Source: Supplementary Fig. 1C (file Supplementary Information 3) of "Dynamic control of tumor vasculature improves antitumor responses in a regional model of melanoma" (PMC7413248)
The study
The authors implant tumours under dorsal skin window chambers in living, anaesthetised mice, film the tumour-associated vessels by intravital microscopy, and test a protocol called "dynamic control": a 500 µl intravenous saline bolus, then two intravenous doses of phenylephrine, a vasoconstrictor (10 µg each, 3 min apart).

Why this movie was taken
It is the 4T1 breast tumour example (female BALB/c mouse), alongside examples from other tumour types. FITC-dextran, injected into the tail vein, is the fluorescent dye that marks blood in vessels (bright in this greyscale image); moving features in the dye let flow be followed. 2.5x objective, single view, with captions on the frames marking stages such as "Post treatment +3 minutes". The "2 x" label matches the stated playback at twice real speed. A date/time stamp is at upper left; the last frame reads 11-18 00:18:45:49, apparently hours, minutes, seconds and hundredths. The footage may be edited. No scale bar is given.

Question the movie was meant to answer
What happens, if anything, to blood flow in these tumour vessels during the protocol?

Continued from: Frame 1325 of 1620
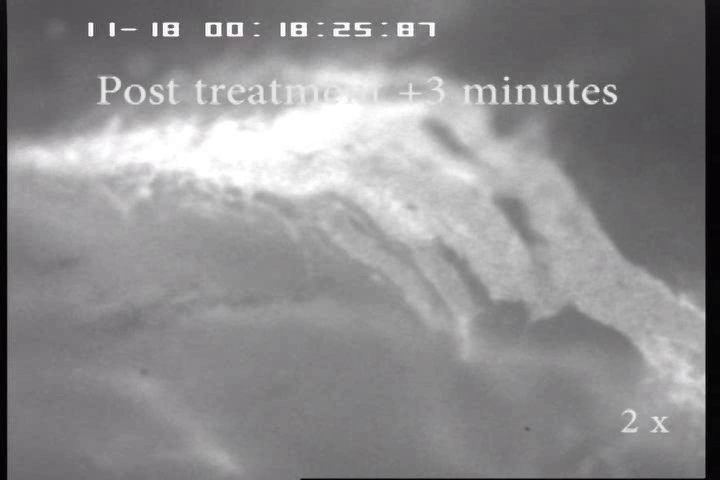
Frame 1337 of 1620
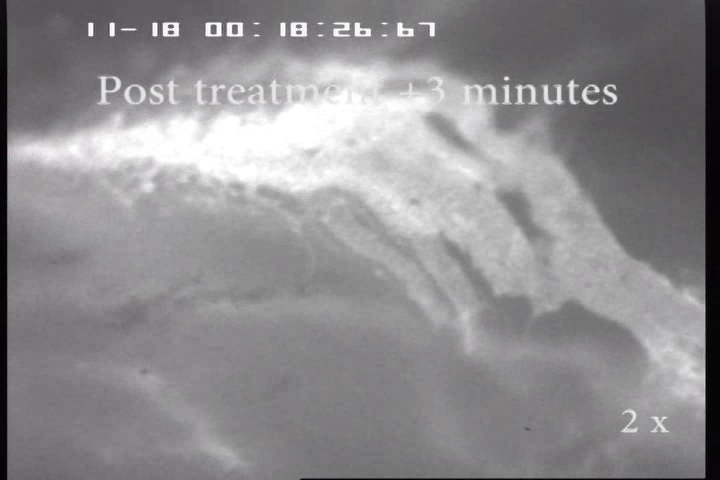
Blood is flowing in its original direction again. In the still moments before and after a breath, the dextran texture drifts along the far trunk toward the sheet and more slowly through the sheet toward the near end. The pace is somewhat below that under "Phenylephrine", while the side branches hardly move. The pressure gradient across the bed has therefore been restored in its original sense, mainly through the trunk.

For the first 0.4 s by the clock the vessels hold position. The sheet, side branches, far trunk and deeper vessels then shift together, probably with a breath, and are nearly back within another 0.2 to 0.4 s. The slits and branch widths return essentially unchanged, so this is not constriction or a surge of flow.

The bright near end and the duller trunk and side branches look much the same before and after the breath. Since blood runs from the duller trunk toward the brighter near end, the gradient is not an inflow front from the near end; a thicker sheet or overlapping vessels explains it better. As the bed settles, small unlabelled specks emerge in the brightest part, more likely through refocusing than as red-cell aggregates. The larger mid-sheet spot moves only with its neighbouring slit, favouring a fixed gap.

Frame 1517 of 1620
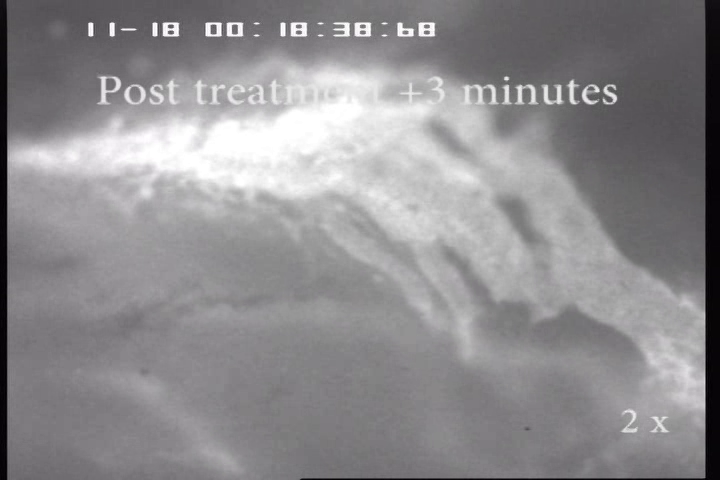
The 4T1 bed stays open and keeps flowing forward over these 12 s by the clock. In every pause between movements the dextran texture drifts from the trunk into the sheet and on toward the near end. Drift is fastest in the trunk, about half as fast in the sheet, and slow or absent in the side branches, well below their baseline speed. The trunk has thus recovered most of its earlier pace while the branches have not, so the two inflows are probably fed separately.

Breathing moves sheet, side branches and deeper vessels together about every 1.2 s, near 48 times a minute. That is faster than under "Phenylephrine" but slower than at baseline. Each time the bed returns with its calibres preserved, so these are not vascular contractions. The slight smearing of slits and spots in the last frame is probably the next breath.

The sheet's bright near end and duller trunk persist although blood keeps passing from one to the other, so a thicker dye column, overlapping vessels or earlier leakage fits better than an advancing front. Unlabelled specks that recur in place while blood moves past are gaps or stationary aggregates, not drifting red cells. Surrounding tissue brightens little, but 12 s is too short to judge leakage.

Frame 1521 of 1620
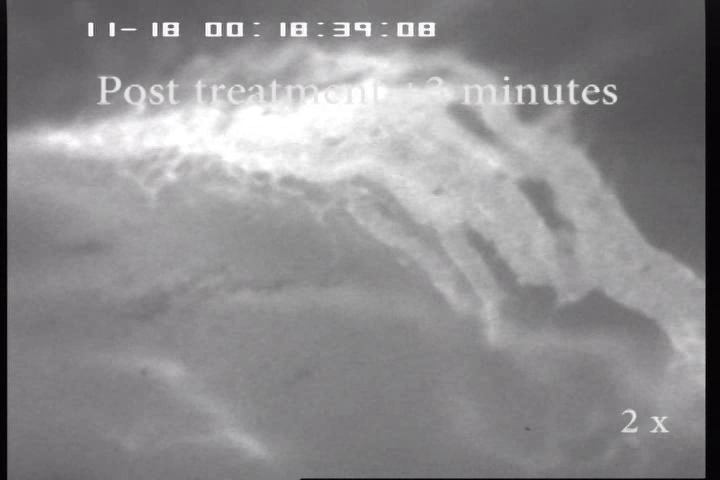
The tumour bed rides through another tissue movement, probably a deep breath, and its vessels come out unchanged in calibre and filling. Within 0.2 s by the clock the sheet, side branches, trunk and deeper vessels lurch together and blur. By 0.4 s they have come most of the way back, with the same slits and channel widths. This confirms that the smearing at the end of the last interval was the start of a movement. Contraction of vascular smooth muscle would be unlikely to act on all these vessels at once and relax so quickly.

The bed settles at a slightly different position and focus, which resolves the bright near end better. Its upper side now shows an arching band partly separated from the sheet, and its lower margin a mesh of fine loops. That supports overlapping vessels as one reason for the brightness there, rather than incoming dye-rich plasma. Small unlabelled specks in the sheet also sharpen. The movement is too brief and large for flow to be read during it.

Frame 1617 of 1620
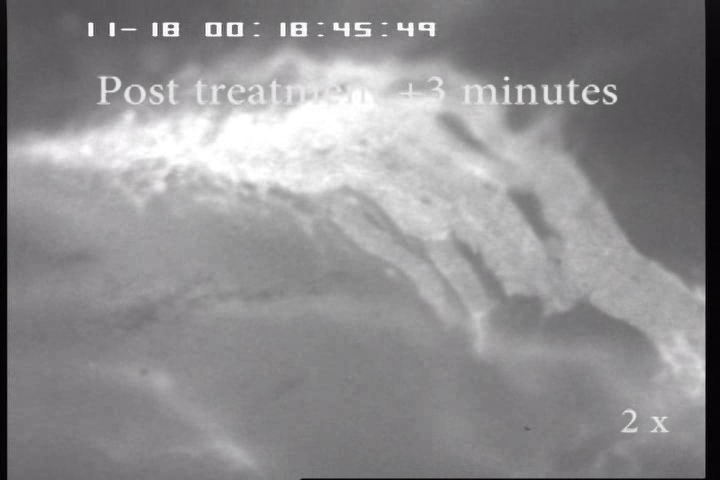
The tumour bed ends the movie open, filled and flowing in its original direction. Over these last 6 s or so the dextran texture streams along the far trunk into the sheet and more slowly on toward the near end. The outer side branch creeps toward the sheet at about a tenth of its baseline speed, and the inner shows no resolvable drift. The main route is perfused while the branches stay close to stalled. Channel calibres do not change, so no vasomotor response is visible here.

Breath-sized movements stop: after coming about every 1.2 s, none follows the one just before, for over 6 s. Either the mouse pauses its breathing or its breaths no longer move the chamber; the blood keeps flowing meanwhile.

The bright near end neither advances nor drains, again favouring overlapping vessels or a thicker dye column there. The mid-sheet spot keeps its place beside the slits while blood texture passes, so it is probably a gap or pillar; a short bright streak next to the upper slits also stays put.

Overall, flow in this bed was fast at baseline, slow under "Phenylephrine", reversed and then nearly still after treatment, and finally forward again. Lasting constriction or collapse is not supported, and without a control the sequence cannot be pinned on phenylephrine.

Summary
A 4T1 tumour in mouse skin is supplied by a disorganised bed: a broad vascular sheet, paired side branches, a far trunk and fine marginal loops. FITC-dextran labels plasma, so brightness reflects dye concentration, red-cell content and lumen depth, while the drift of its fine texture reports flow.

At baseline (clock 00:07:52) and under "Bolus", blood ran along the side branches from their shared far end into the sheet, at about two to three branch-widths per second. When "Phenylephrine" appeared (00:09:57) the sheet was dimmer. Trunk, sheet and branches still flowed toward the near end, but the branches ran three to four times slower, without narrowing. Less-labelled blood then entered along the trunk. Breathing twitches had slowed from about 85 to about 21 a minute.

Around 00:15:31, after a cut, forward flow was weak. At about 00:15:33 it reversed throughout the bed, and blood from the sheet pushed the bright contents out of the inner and then the outer branch. The reversed flow faded, and no drift was resolvable by 00:15:50. By 00:18:26, after another cut, the sheet and trunk were brilliant and flowing forward again until 00:18:45, with the branches nearly stalled.

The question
The movie shows that flow in these vessels slowed, reversed and partly recovered during and after the protocol. Branch flow was about a third to a quarter of baseline under "Phenylephrine" (frames 693–989), when neither stasis nor reversal occurred. Reversal is filmed in frames 1009–1213 and fades by frame 1305. Forward flow is present in frames 1325–1617, mainly through the trunk. The outer branch kept its width throughout, so no constriction or lasting shutdown of these channels is supported; the cause probably lies in pressures set by vessels outside the view.

Speeds are relative, because there is no scale, and baseline flow in the sheet was too fast to follow. Cuts hide when the slowing began, what happened in the five minutes before the reversal, and how flow recovered. There is no untreated control, injection times are unknown, and mouse tumours can change red-cell flux twofold or more within an hour unprompted [PMC2033835]. The sequence therefore follows the protocol but cannot be assigned to saline or phenylephrine alone.

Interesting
1. The whole bed turned around within about 2 s and the branches then cleared from the sheet end (frames 1009–1213). The pressures at its two ends must have been nearly equal and then crossed. I am confident of the reversal, not of its cause. In small rat sarcomas a pressor lowered flux, presumably by constricting host feeders [PMC2363484]. Imaging those feeders with arterial pressure recorded, against saline alone, would test this.

2. At the end the trunk flowed well while the branches hardly moved (frames 1525–1617), although at baseline the branches ran briskly. The two inflows probably have separate feeders that recover separately. Confidence is moderate. Labelled red cells and a wider field would show which feeder stayed constricted.

3. Breathing twitches slowed about fourfold by "Phenylephrine", partly recovered, and were absent for the last 6 s. A pressor reflex, anaesthesia or animal decline could each do this and change tumour perfusion too. The rhythm change is clear, its cause unknown. Recording respiration, blood pressure and anaesthetic depth alongside flow would separate a systemic from a local effect.

4. The sheet and trunk went from nearly indistinct to brilliant while deeper vessels changed less (frames 1305, 1325). A dye top-up is likely. Logged injections, fixed gain and a second dextran colour would separate new delivery from redistribution.

